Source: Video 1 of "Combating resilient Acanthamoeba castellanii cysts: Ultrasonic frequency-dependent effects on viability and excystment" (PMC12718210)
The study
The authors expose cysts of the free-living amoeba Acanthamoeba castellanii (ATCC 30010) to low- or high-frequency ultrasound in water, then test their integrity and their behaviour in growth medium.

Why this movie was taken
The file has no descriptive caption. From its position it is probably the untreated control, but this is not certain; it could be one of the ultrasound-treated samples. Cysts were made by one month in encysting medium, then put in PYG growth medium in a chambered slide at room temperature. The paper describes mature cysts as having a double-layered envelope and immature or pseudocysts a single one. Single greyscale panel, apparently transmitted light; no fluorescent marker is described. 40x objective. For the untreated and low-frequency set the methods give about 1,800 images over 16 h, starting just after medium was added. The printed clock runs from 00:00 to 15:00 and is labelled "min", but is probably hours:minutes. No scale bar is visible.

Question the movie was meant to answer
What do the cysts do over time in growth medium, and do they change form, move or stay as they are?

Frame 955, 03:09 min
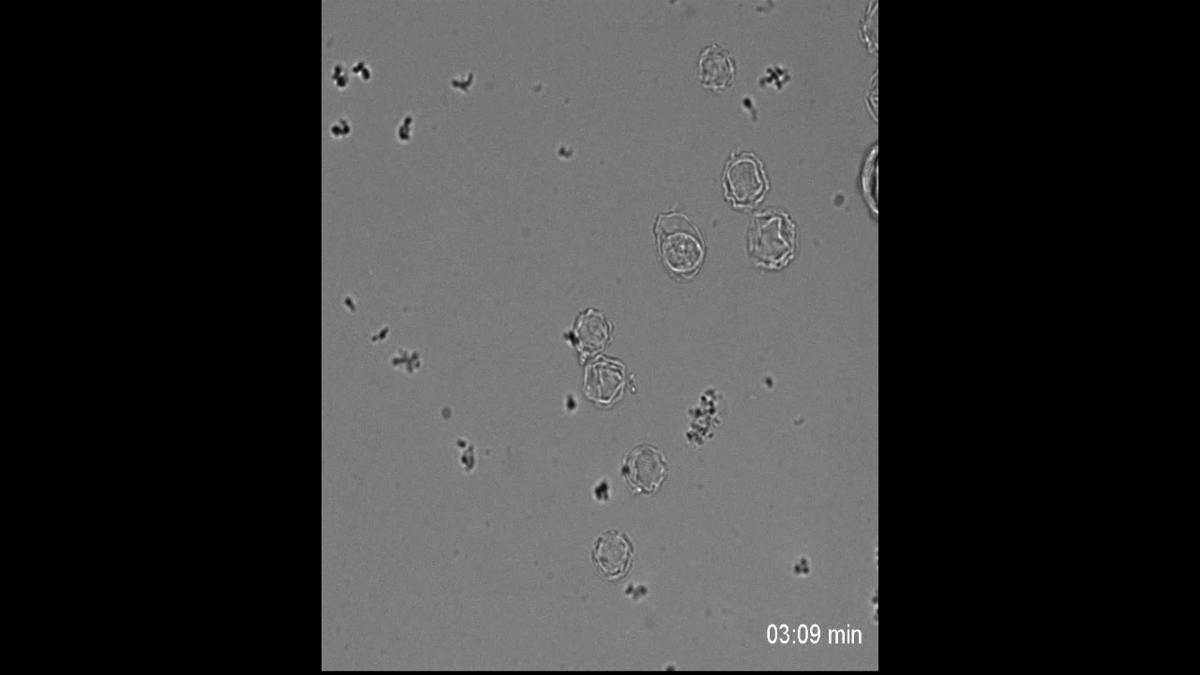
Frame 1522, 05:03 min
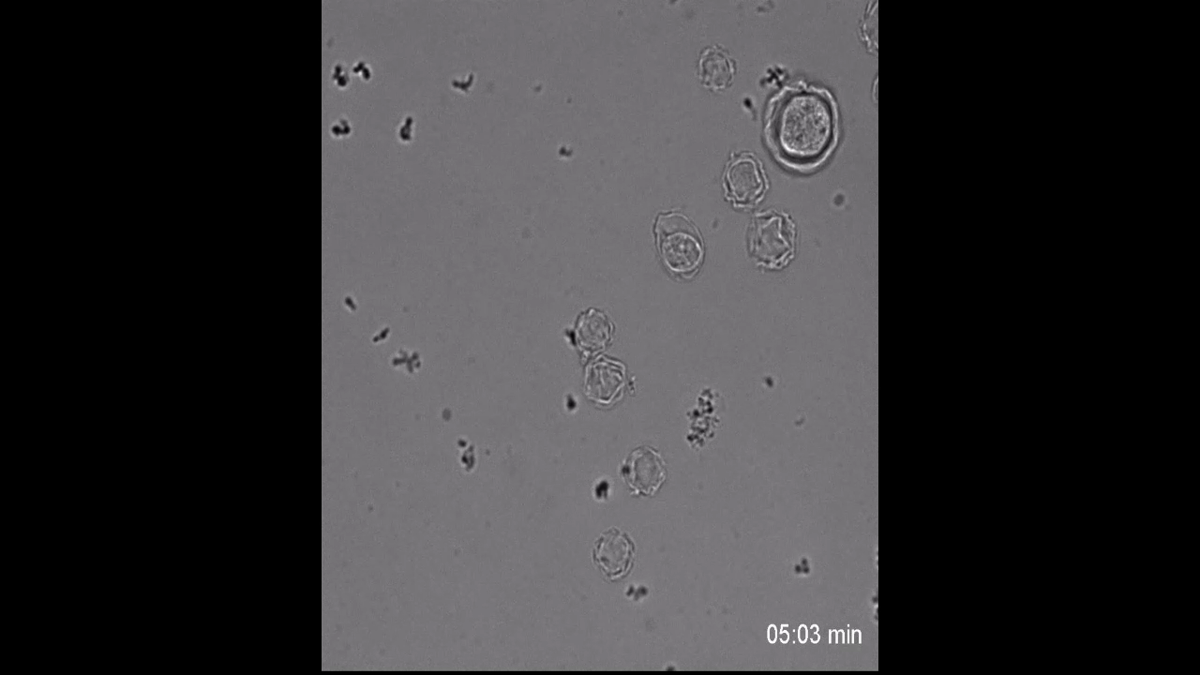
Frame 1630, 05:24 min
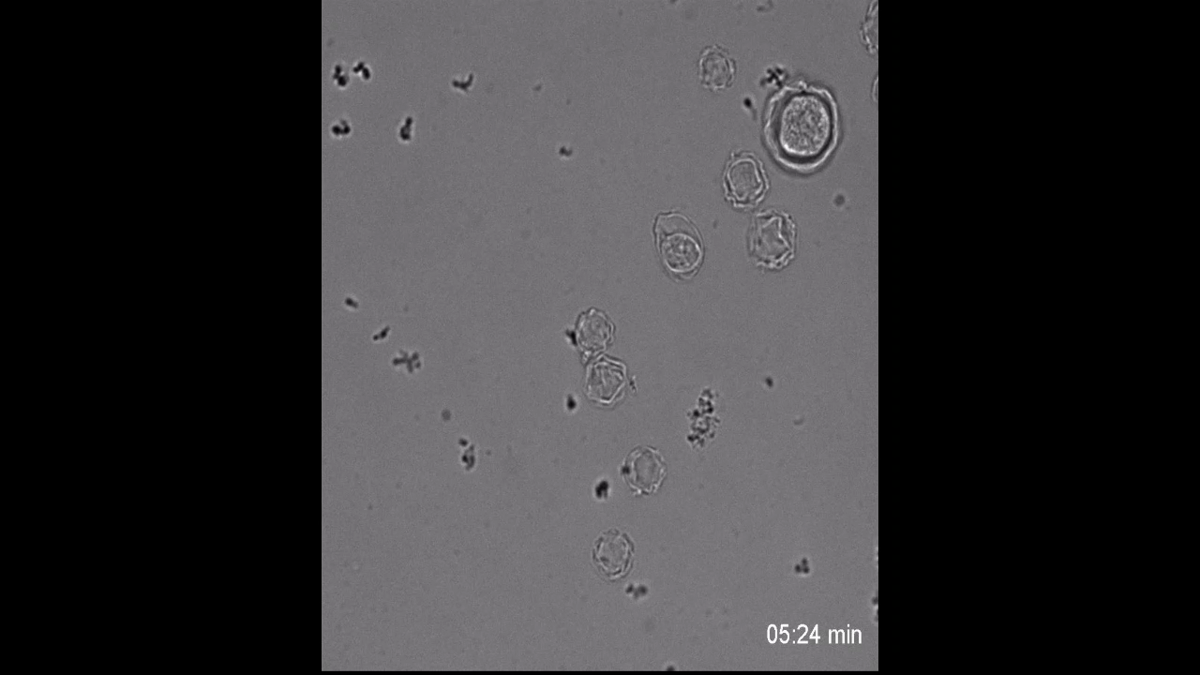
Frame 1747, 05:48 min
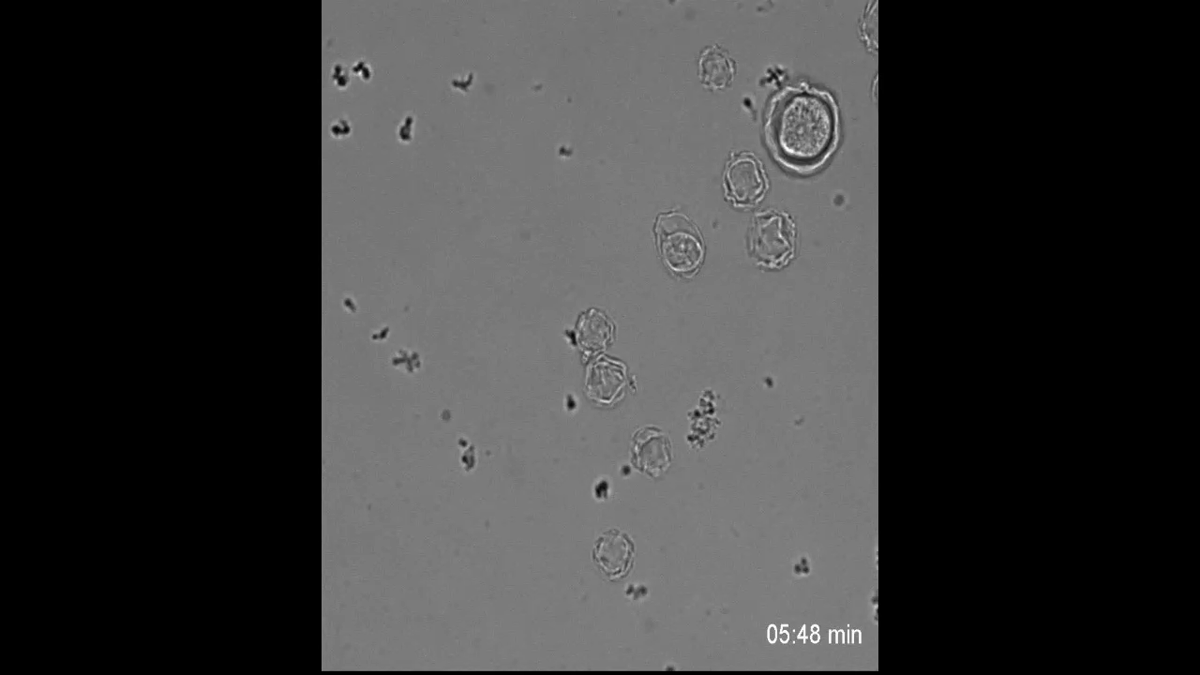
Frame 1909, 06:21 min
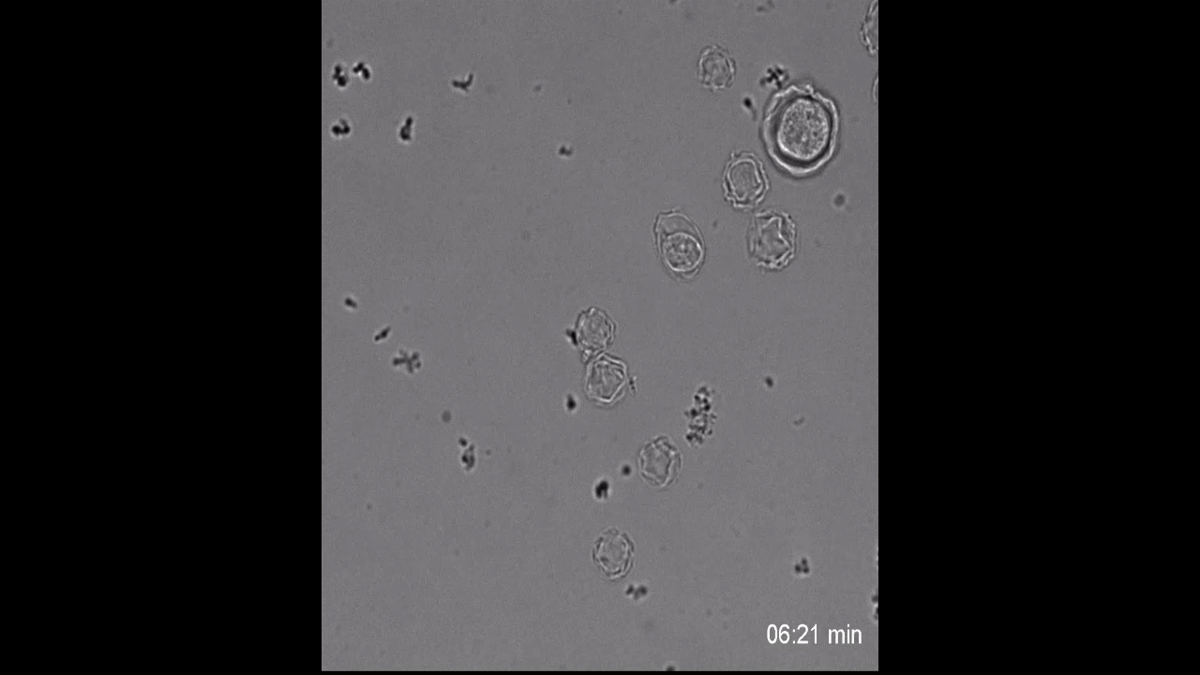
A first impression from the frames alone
Trophozoites repeatedly tow, collect and drop closed cysts. Seen: several amoeba passes include one to several walled cysts moving with the cell while nearby debris stays put. Resting cysts start moving only when touched, and some are later released still closed. The background describes cysts that stay or excyst; it does not mention transport by active cells. Known: Acanthamoeba trophozoites bind surfaces through mannose-binding protein and can take up particles. Inference: reversible surface adhesion disperses or gathers dormant cells. This also means that 'movement' of cysts in such an assay can be mistaken for a viability response.

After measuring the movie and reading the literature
Crawling amoebae carry and drop walled cysts
In this film, three passing amoebae picked up six resting walled bodies (cysts or perhaps empty shells), carried them along with some debris, and left some at new places, although other cysts moved with no amoeba in sight.

Acanthamoeba cysts cannot crawl, so a cyst that changes place is moved by something. What the film cannot tell comes first: whether the cargo is alive, whether it is stuck outside or partly engulfed, and what holds it. Those need viability stain, z-stacks and killed or bead cargo.

What is seen is transport. In three amoeba passes of the main film I count six resting walled bodies picked up, and in six of six there was no visible displacement before the cell or its cargo arrived, within the limit of one image per 3 clock units. At 02:03-02:21 a cell takes one body of a resting pair, sheds two bodies at a new site, then takes an isolated cyst off the field. At 11:51-12:21 a cell arrives with two walled bodies, collects three more, and leaves the first two behind. At 13:54 a resting cyst is touched, carried and released by 14:27. Five bodies are released in view. Distant objects stay within a median 0-1 pixel, which speaks against stage drift or uniform flow.

It repeats: video 2 shows two pick-ups by one cell, video 5 three passages with walled cargo, and video 4 moving tangles that cannot be counted. Sparse sampling of video 3 showed neither trophozoites nor carrying.

Several results go against the first reader. Cysts also move untouched: one travelled about 35 um with no amoeba nearby, and others shifted early on and in video 5. Contact is not always enough: one body of the first pair was barely displaced, and another cyst touched or nearly touched at 14:21-14:24 stayed. Debris in the path is moved too, and released bodies later turned or shifted by up to about 13 pixels. Closed, living contents are not shown: some cargo looks hollow and texture did not decide.

The best account is mechanical, unselective and reversible carrying by a crawling cell. Sticking is inferred; the mannose-binding idea is untested; partial engulfment remains open.

The source text read and both data figures report counts and emergence, not carrying; the graphical abstract was not opened. The nearest paper opened, PMC9806144, links aggregation to encystment; the passages returned do not describe carrying of existing cysts. What is left as new is the filmed pick-up and release of walled bodies from the same culture. This is real and repeated but modest, and it probably extends a general tendency of amoebae to drag what they touch (inference).

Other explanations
1. Flow, settling or unseen threads: about 5% for the six pick-ups, because neighbours stay; likely, but untested, for the cell-free movements. 2. Partial engulfment and expulsion: about 15%; cells overlap walls (a check frames 3649-3657; a check frame 473); cannot be separated in one focal plane. 3. Amoebae still attached to the shells they hatched from: about 5% as main cause; does not explain the six mid-field pick-ups, may explain cargo already present on entry. 4. Cargo is empty or dead walls (compatible with any of these): open; interior texture s.d. 7-23 for small bodies against 19 in the large granular cyst and 1.2-1.4 for background does not decide; some cargo in videos 2 and 5 looks hollow.

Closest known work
Nearest paper opened: PMC9806144 (keyword passages only; abstract). Same: Acanthamoeba, including ATCC 30010, gather in groups, and aggregation is linked to encystment on contact lens material. Different: the passages returned describe no carrying of ready-made cysts. PMC12626805 (keyword search, no match): time-lapse motility and encystment. Abstracts only: PMC11934332, PMC9692275 (adhesins, wall proteins), PMC9511172 (excystment). Recalled, not checked: A. castellanii collecting bacteria in rear 'backpacks'. Left as new: filmed pick-up, carrying and release of walled cysts or shells of the same culture; my search covered titles and abstracts of open papers only.

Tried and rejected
Frame-difference activity plot: dominated by flicker, not used. Template tracking of carried and rolling cysts: failed, so distances are hand readings. Interior texture for empty versus full: inconclusive. Before/after template test: useful for stayers, but edge objects, the crop border strip and merged cyst pairs make its moved-cyst counts approximate; pick-up counts are by eye, by one observer, not blinded.

